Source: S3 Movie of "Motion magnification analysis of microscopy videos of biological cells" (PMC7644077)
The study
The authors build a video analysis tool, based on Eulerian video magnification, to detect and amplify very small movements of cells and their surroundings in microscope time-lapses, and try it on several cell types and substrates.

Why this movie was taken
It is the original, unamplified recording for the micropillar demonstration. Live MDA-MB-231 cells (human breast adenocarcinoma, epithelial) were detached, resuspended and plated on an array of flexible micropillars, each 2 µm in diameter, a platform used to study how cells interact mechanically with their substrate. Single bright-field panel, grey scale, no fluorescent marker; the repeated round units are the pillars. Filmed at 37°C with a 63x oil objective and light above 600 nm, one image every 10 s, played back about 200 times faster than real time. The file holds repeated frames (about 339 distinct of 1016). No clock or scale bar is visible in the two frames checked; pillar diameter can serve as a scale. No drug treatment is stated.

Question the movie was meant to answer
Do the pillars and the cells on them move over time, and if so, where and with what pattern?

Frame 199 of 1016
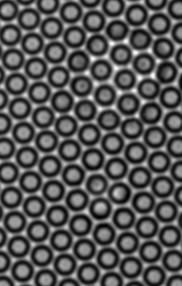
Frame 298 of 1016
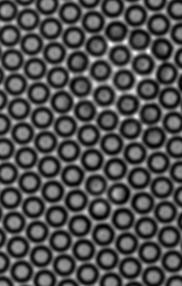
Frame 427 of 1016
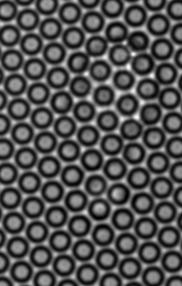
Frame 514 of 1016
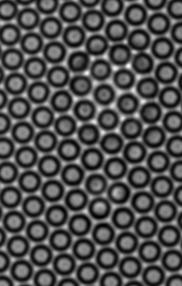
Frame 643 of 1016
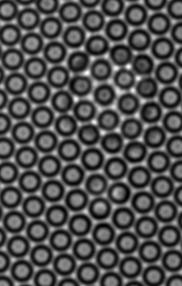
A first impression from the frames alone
Front marked first, then quick rear release, with a strand-like feature at the rear and apparent pillar recoil. Seen: a front-corner pillar is already dark at frames 427-464 while the rear-corner pillar is still deeply shaded. Around frame 464 the gap between the rear pillar and its inner neighbour loses its bright spot and looks crossed by a fine mottled feature. By frame 514 the rear pillar has cleared and the inner neighbour has become the dark margin. The earlier notes measured an inward creep of about 0.15 µm at the rear pillar, then a return. Inference: a stretched rear attachment or retraction strand yields to actomyosin tension. This sequence is less natural for a rolling sphere, which should shift front and rear together. It is the best candidate for real traction in the movie.

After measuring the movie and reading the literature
A pulled pillar springs back at cell rear
In one movie of one breast cancer cell on flexible pillars, the pillar at the cell's rear corner was slowly drawn inward by about two pixels (roughly 0.2-0.3 µm) and then moved about halfway back within some six movie frames, most likely the ordinary pull-and-release of a cell edge rather than a trick of shading.

Limits first. The decisive controls (an inert bead, fluorescent pillar tips, a membrane dye, blebbistatin) do not exist here, and the paper's spectra of this experiment would not open. This is one event at one pillar of one cell.

What is seen: the rear-corner pillar creeps inward from about frame 381, sits about 2 px off its lattice position at 471-491, then moves back 0.97 px with a midpoint at frame 494, in about six file frames. The movement points away from the cell, and far pillars shift at most 0.055 px. Two front pillars had darkened before the rear cleared, so the order 'front marked first' holds. The inner neighbour then darkens, also as reported.

Is it shading? The whole ring image moves together, copied shading moves the fit by at most 0.06 px, and an injected shift is recovered. At pillar 28 shading clears eleven frames before the displacement returns. Smooth shading is therefore not the cause, although a many-term regression on shading descriptors can mimic 0.78-0.83 of the trace. Bending of light by the cell is harder to dismiss. Under the early round cell every dark pillar measured (8 of 8, then 7 of 7) sits outward by about half a pixel. That is the opposite sense to the later inward load, which argues against the rival, but a thin spread edge could act differently.

The strand is better supported than I first wrote. An oriented score between pillars 69 and 70 peaks at frame 457, three times the highest cell-free control, and drops as the rear clears. Fine structure is there; whether it is a retraction strand is untested, because the score is raised before and after too. The bright gap dims but is not lost.

Elsewhere in the movie 16 of 21 release-like jumps point outward, but among the 12 with clear brightening only 7 do, so I do not claim a rule. In 8 of 9 well-timed jumps shading cleared before recoil, which hints that the edge withdraws before the last link gives. A front pillar relaxed near the same moment, but no coupling beyond chance was found.

The source paper describes oscillating pillars, waves and bursts, not this release. Micropost work on osteoblastic cells already shows inward loading, trailing detachment and force falling at both ends. Most likely this is a real traction release, about 85%, and an ordinary one. Actomyosin and adhesion rupture remain inferences.

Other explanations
1) Smooth brightness gradient biasing the fit: about 1%. FOR: R2 0.78-0.83, near-simultaneous timing. AGAINST: transplant bias at most 0.06 px, pillar 28 decoupling. 
2) Refraction or illumination tilt moving the defocused pillar image as a whole: about 11%. FOR: it would move all ring features together, and the transplant test does not model it; under the round cell 8 of 8 (frame 13) and 7 of 7 (frame 17) dark pillars are displaced outward, mean 0.52-0.60 px (from a check values), which may be optical. AGAINST: that shift is outward, whereas the spread cell's loading of pillar 64 is inward by about 1.8 px; the same pillar at similar shading (0.66-0.70, frames 13-17) was outward. A thin lamella might bend light differently from a round cell, so this is not excluded. 
3) Rolling sphere or debris: about 1%; no route to roughly 100 frames of inward load then release. 
4) Drift or focus jump: below 1%; far pillars move at most 0.055 px. 
5) Edge sliding off versus strand rupture: a split inside the best explanation, not decided.

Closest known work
Nearest, PMC9814462 (opened, search passages): MC3T3-E1 cells on PDMS microposts; inward traction grows as the cell elongates, trailing region detaches, traction drops in both leading and trailing regions. Same: load, rear release, front relaxing. Differs: cell type, minute-scale maps (release 69-81 min). 
PMC9061871 (opened, search passages): same cycle, front protrudes 0-144 min, trailing release 144-165 min, force falls at both ends. Differs: double-sided posts, time scale. 
PMC11263313, PMC10952526: cancer-cell traction, openings only. 
Wolfenson/Feld pillar papers are cited by the source; my searches did not return them, not read. 
LEFT AS NEW: only a finely timed recoil in one MDA-MB-231 cell, and the shading-then-recoil order below.

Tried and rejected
Force balance by vector sum: unusable, one bad lattice assignment (no. 75) dominates and inflates the 'others' rms in a check. Repeated frames: none seen among kept frames (mean difference at least 2.9; residual lag-1 r 0.095; no period 3), so the stated 339 distinct images is not reflected and seconds stay provisional. S4 as an independent check: rejected. Box texture as strand detector: replaced by the oriented score with a painted control. Front-rear coupling: inside the null. My earlier phrase that releases are 'typical, about a dozen': withdrawn, since only 7 of the 12 brightening events point outward; some lie 80-110 px from the cell centre and may belong to other processes entering the field.

